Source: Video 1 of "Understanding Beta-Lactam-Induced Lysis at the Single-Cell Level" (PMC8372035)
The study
The authors combine a mechanical model of the bacterial cell envelope with single-cell microscopy of Escherichia coli exposed to beta-lactam antibiotics. They ask whether turgor pressure, mechanosensitive channels and cell shape affect how individual cells respond.

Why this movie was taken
It shows the reference condition, a population of wild-type E. coli (strain MG1655) in the time after treatment with cephalexin, a beta-lactam that inhibits penicillin-binding proteins, enzymes that maintain the peptidoglycan cell wall. Cephalexin was used at 50 µg/mL, about 2.5 times the minimum inhibitory concentration. Control cells were log-phase and imaged at 37°C under LB-agarose pads containing the drug; the movie's own legend does not state the mounting. Single panel, phase contrast, no fluorescent marker. One frame per minute for about 1.5 h; the printed clock is hours:minutes:seconds. The field is about 126 by 128 µm. Scale bar 20 µm.

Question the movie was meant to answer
How do individual cells in a wild-type population look and change over time during cephalexin treatment, and how much do they differ from one another?

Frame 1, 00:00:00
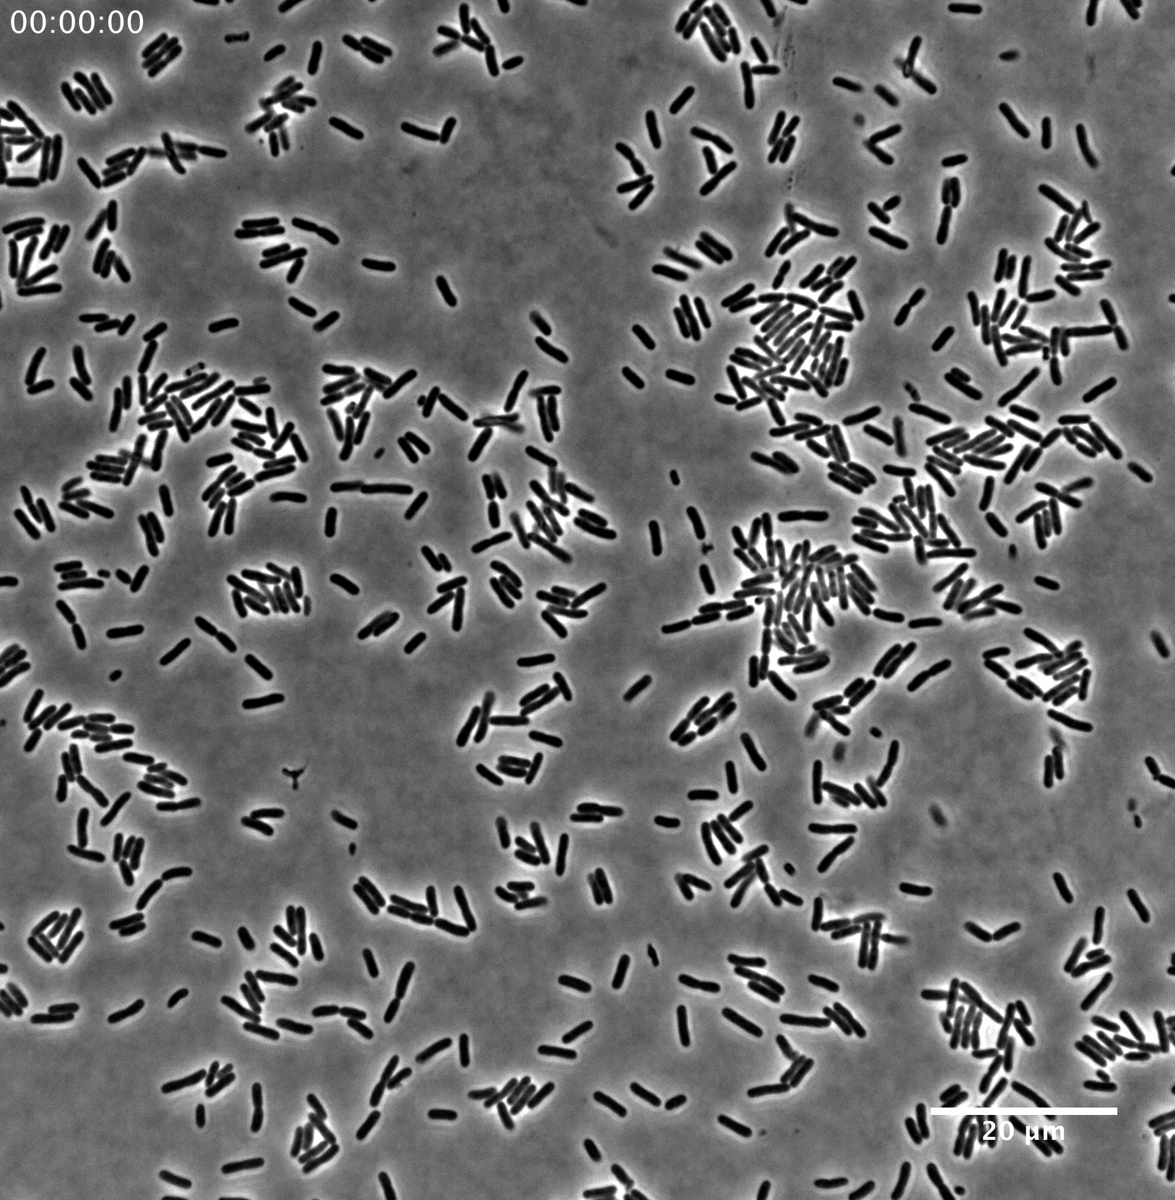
These E. coli are rods held in shape by a thin peptidoglycan mesh between inner and outer membranes, which bears much of the load of turgor pressure from the crowded cytoplasm. To grow, a rod must keep cutting and cross-linking this mesh: the elongation machinery inserts material along the side wall, and the division machinery builds a septum at midcell. From other work, cephalexin preferentially blocks PBP3 (FtsI), the septal cross-linking enzyme, so elongation can continue while division stalls, and wall cutting without matching synthesis can eventually open a weak spot. The experiment asks how each cell's envelope then copes with turgor, and how much cells differ.

At clock zero the envelopes look largely intact. Most cells are smooth, straight rods about 2–5 µm long and 1 µm wide, and their uniformly dark phase contrast indicates a dense, retained cytoplasm. The spread in length and the midcell constrictions in some longer cells fit an unsynchronised, log-phase population caught at different division stages, so the drug probably meets cells with septa at different degrees of completion. I see no clear bulges or long filaments. A few pale or fragmented bodies are probably out-of-focus cells, debris or cells already dead, and should not be counted as drug responses.

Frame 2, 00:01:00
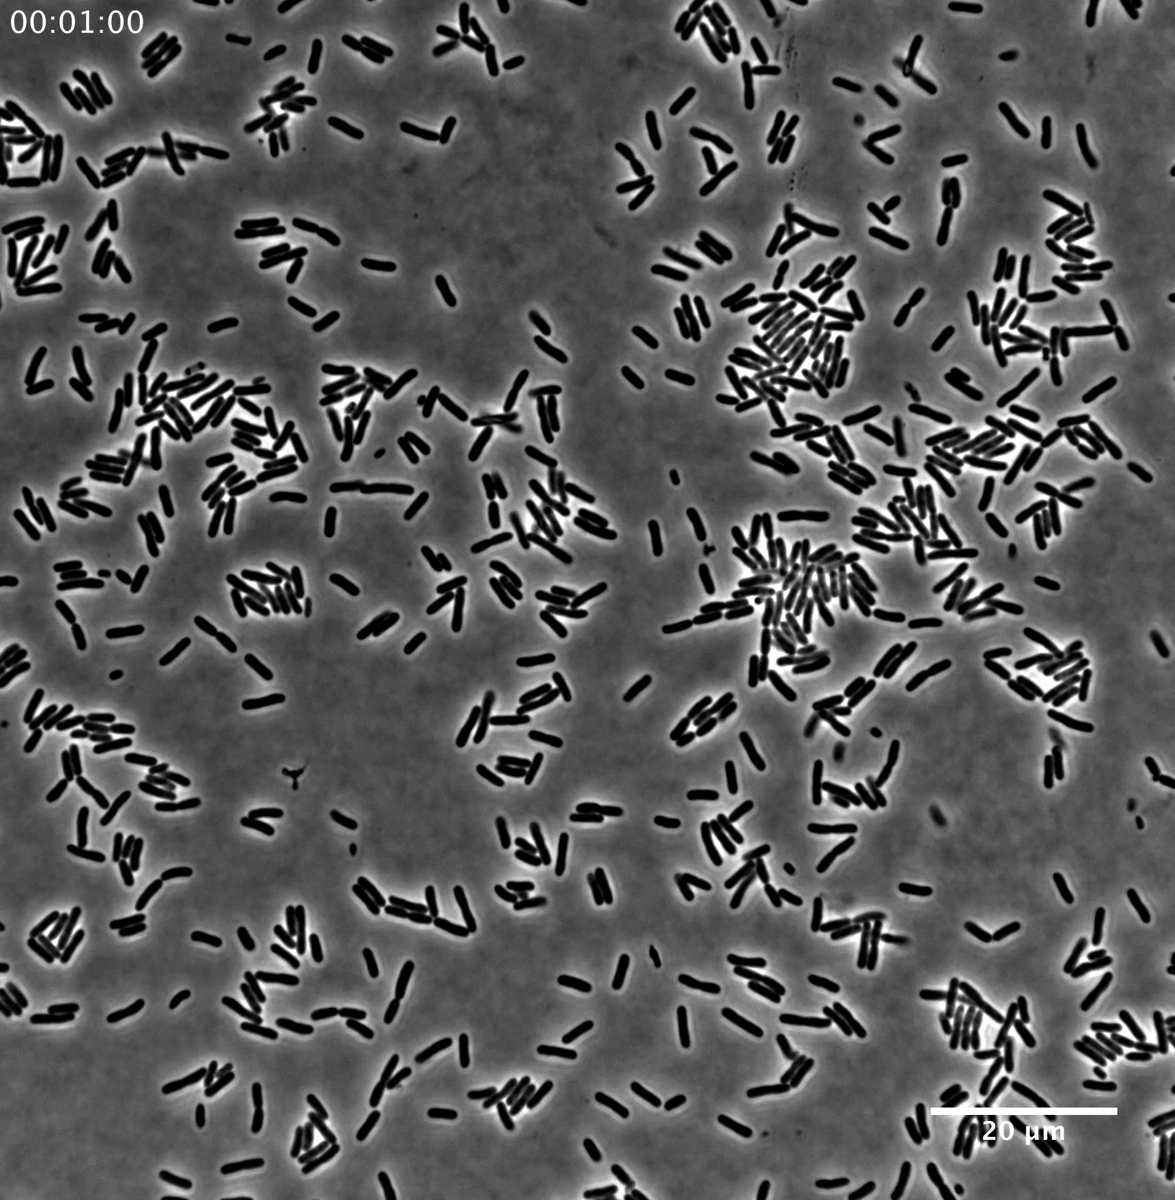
The cells show no visible response to cephalexin in this first minute. They remain smooth rods of about the same length and arrangement, and I see no new bulge, lysis or completed division. At a typical rich-medium doubling time of 20–25 minutes, known from other work, a 3 µm rod would lengthen by only about 0.1 µm per minute, so growth could be continuing below what this comparison resolves. The whole field, background included, has darkened, so the blacker cells should not be read as a denser cytoplasm.

The retained dark contrast tells us the envelopes still hold turgor without gross leakage. It does not tell us whether PBP3 is already inhibited: a blocked septal enzyme would show first as constrictions that fail to finish, and then only as cells age past their normal division time. Any weakening of the wall is probably still too small or too local to change cell shape.

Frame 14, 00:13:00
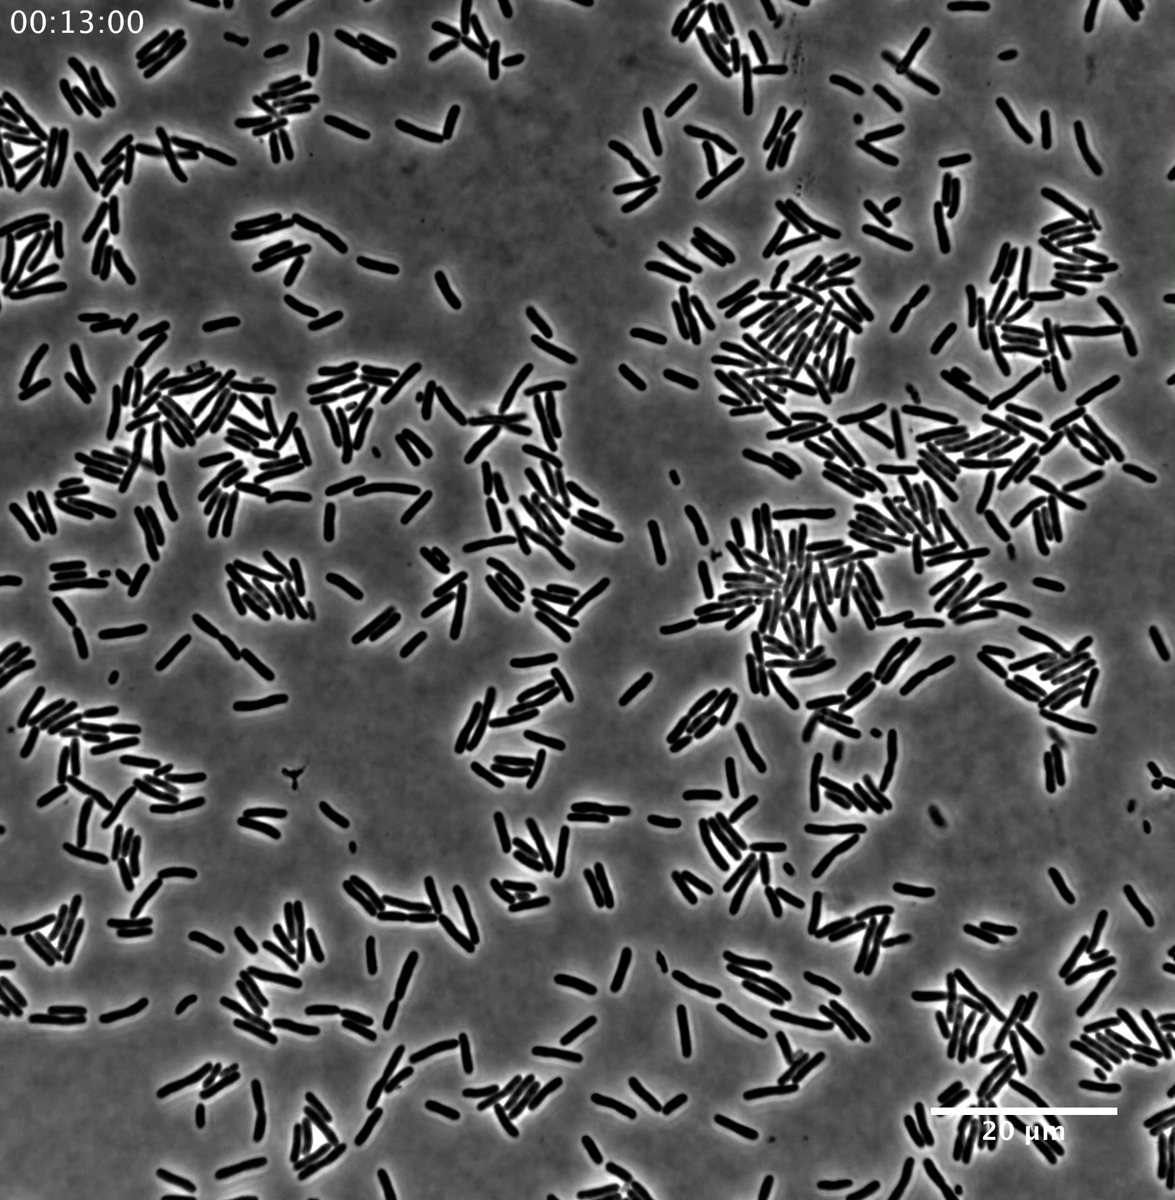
The cells are still growing through their side walls. Many isolated rods have lengthened by roughly 20–30% while keeping about the same width, and packed microcolonies have spread outward as elongating neighbours push one another apart. Side-wall peptidoglycan insertion therefore still keeps pace with wall cutting and turgor, as expected if cephalexin mainly hits PBP3. This growth is slower than the 20–25 minute doubling I assumed earlier; the drug, adjustment to the mount or the medium could each explain that.

Some end-to-end partners have hinged or slid alongside each other, such as a V-shaped pair that is now parallel. These were probably sisters whose septa were nearly or fully closed before the drug acted, so their separation does not argue against a block on new septa. Elongation varies, and a few very short bodies barely change.

I see no convincing bulge or lysis. The cytoplasm stays dark, so the envelopes are holding. Twelve minutes is too short to call the longer cells division-blocked filaments.

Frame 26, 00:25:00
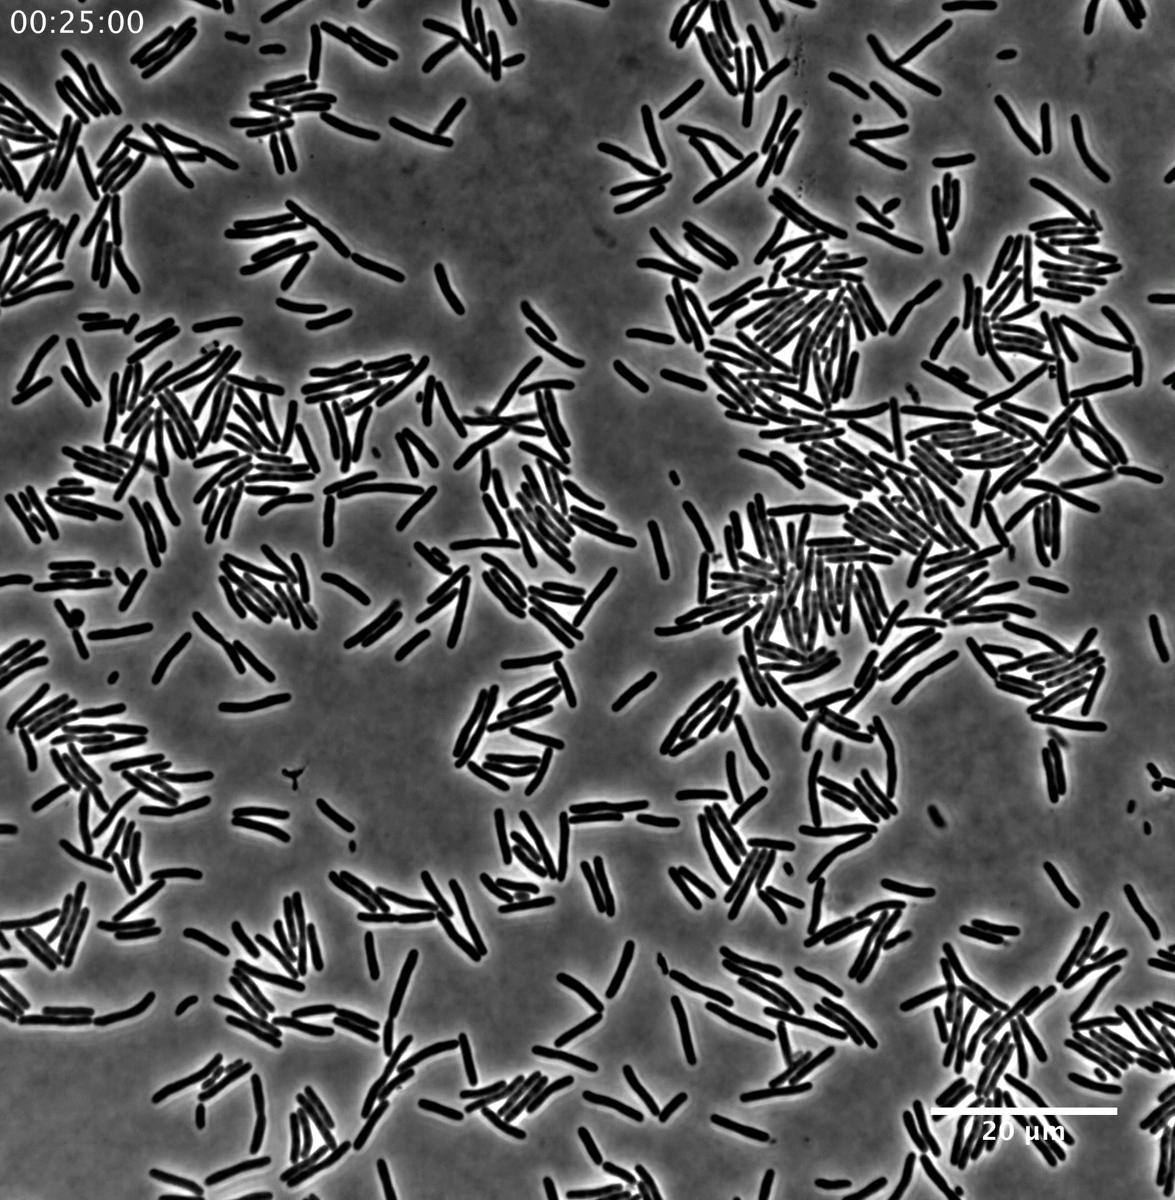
Most cells are still converting side-wall growth into length. Many isolated rods have gained roughly another 30% in these 12 minutes with little change in width, and several now reach 6–7 µm. That implies a length doubling of about 30 minutes, so side-wall synthesis shows no general slowdown. In the crowded microcolonies, elongating neighbours have slid into tighter parallel bundles and closed many of the gaps between them.

Few cells appear to have split. One visibly pinched rod has lengthened while its halves stay joined, which fits a septum stalled by PBP3 inhibition, though a slow normal division is not excluded.

The first likely envelope failure is at such a division site. In a rod whose two halves meet at a pinch, a small bud appeared at the junction at 22 minutes and has swollen into a round, dark bulge by 25. Turgor has probably pushed membrane and cytoplasm through a wall gap at the stalled septum, and the dark contrast suggests that the contents are still retained. Other cells remain smooth rods, and a few tiny bodies still do not grow, so the response is already uneven.

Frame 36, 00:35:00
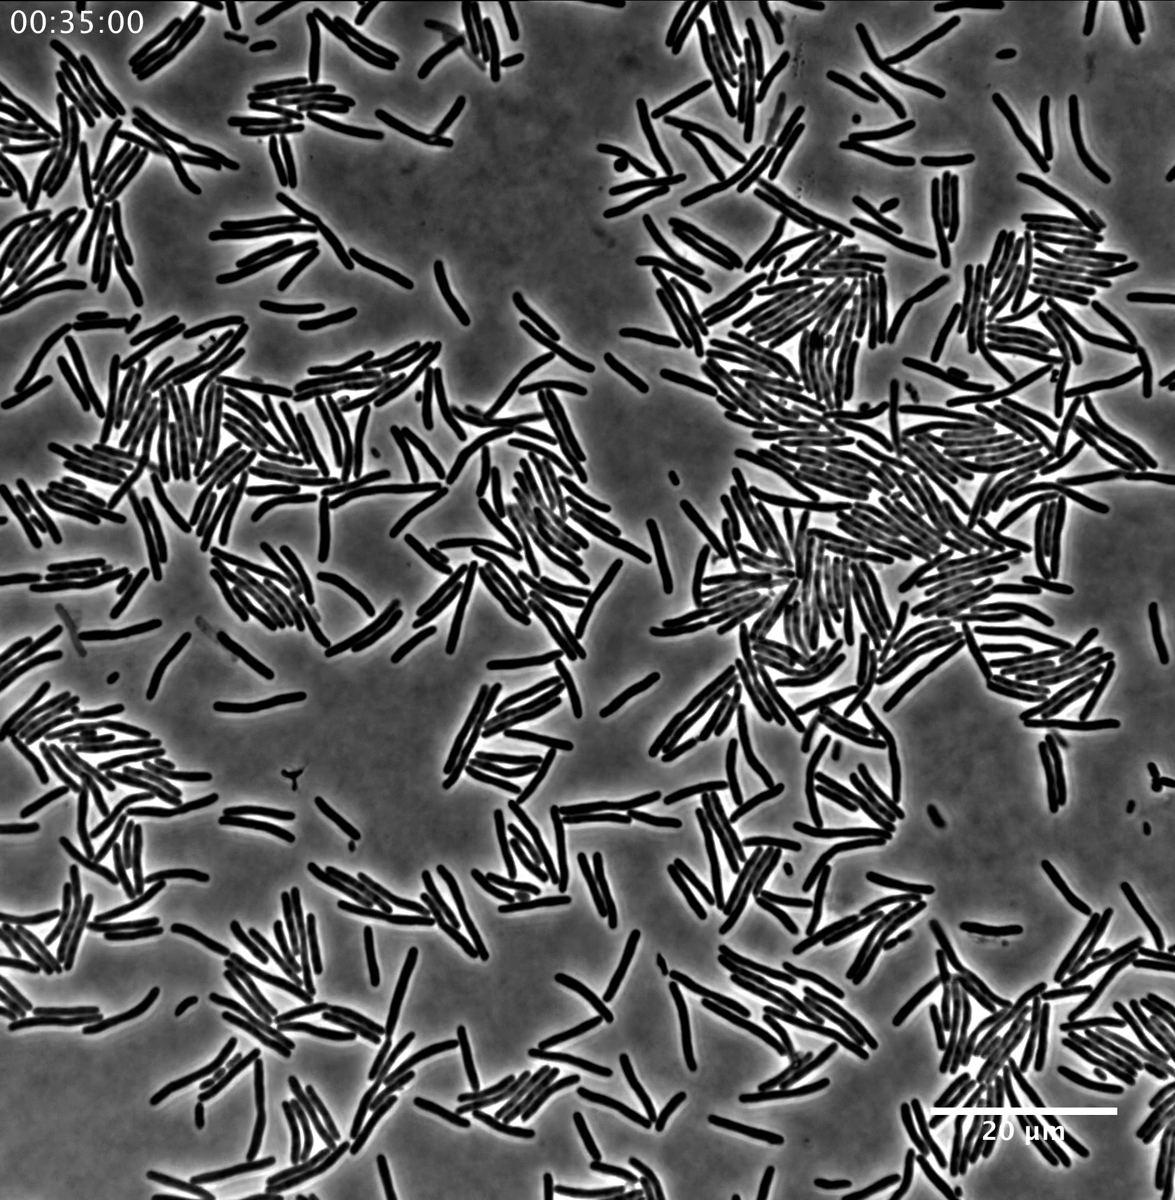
The population is now dividing into cells that lose envelope integrity and a majority that keep growing. The rod that had bulged at its pinched junction kept its dense contents for one more minute, then both halves paled together at 27 minutes, leaving a rod-shaped ghost. Its membrane probably ruptured and let the cytoplasm escape, while enough envelope remained to outline the cell. A second pinched rod put out a dark bulge at its constriction and lost both halves a minute later; the neighbour touching its end, a separate cell from the start, stays dark. A third pinched rod also emptied in both halves at once. The simplest reading is that stalled septa had not sealed, so the halves shared one cytoplasm; a rupture at the septum that opened both sides is the alternative.

One of two parallel rods grew a side bulge near mid-length from about 27 minutes and lysed at 31, leaving faint remnants beside its intact neighbour. Another cell has newly formed a round, dark bulge, so its contents still seem retained.

Survivors that can be measured lengthened by about 25%, some to nearly 10 µm, at almost constant width. With so few divisions visible, filamentation from blocked septation is now the likely reading.

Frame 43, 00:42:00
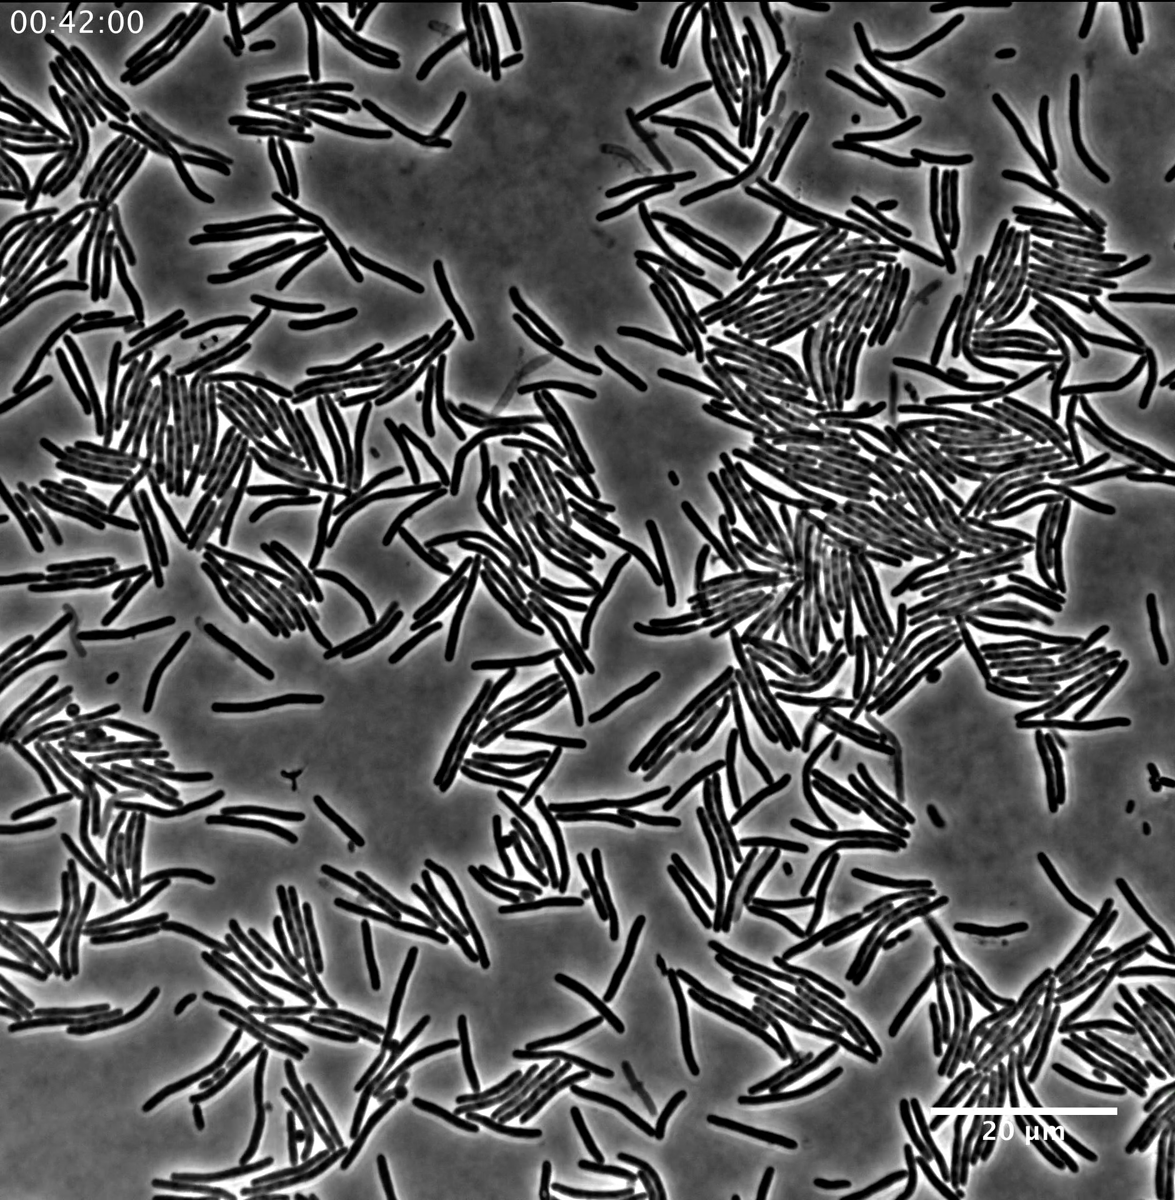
More envelopes are now failing, and failures follow at least two visible courses. The cell with the round bulge at 35 minutes became a pale ghost at 40, so its bulge held the cytoplasm for about six minutes before the membrane probably ruptured. A faster course shows beside an open space, where a rod put out a small dark bud near mid-length and was a ghost one minute later.

A slower course appears in a rod lying in the gap between two packed colonies, pinched since clock zero. It faded over about three minutes, one half well ahead of the other, with only a small grey bleb at the constriction, and the emptied half then narrowed. Slow leakage at the stalled septum, with a partial barrier between the halves, would explain this.

New dark, rounded bulges have appeared on several cells; one at a colony edge formed within a minute or two, suggesting sudden membrane escape through a wall gap. Several failures so far sit at a visible pinch or near mid-length, which supports stalled division sites as weak points.

Most rods stay dark. Measurable isolated survivors lengthened by about 15–25%, one reaching about 11 µm, so side-wall synthesis continues beside lysing neighbours, strengthening the filamentation reading.

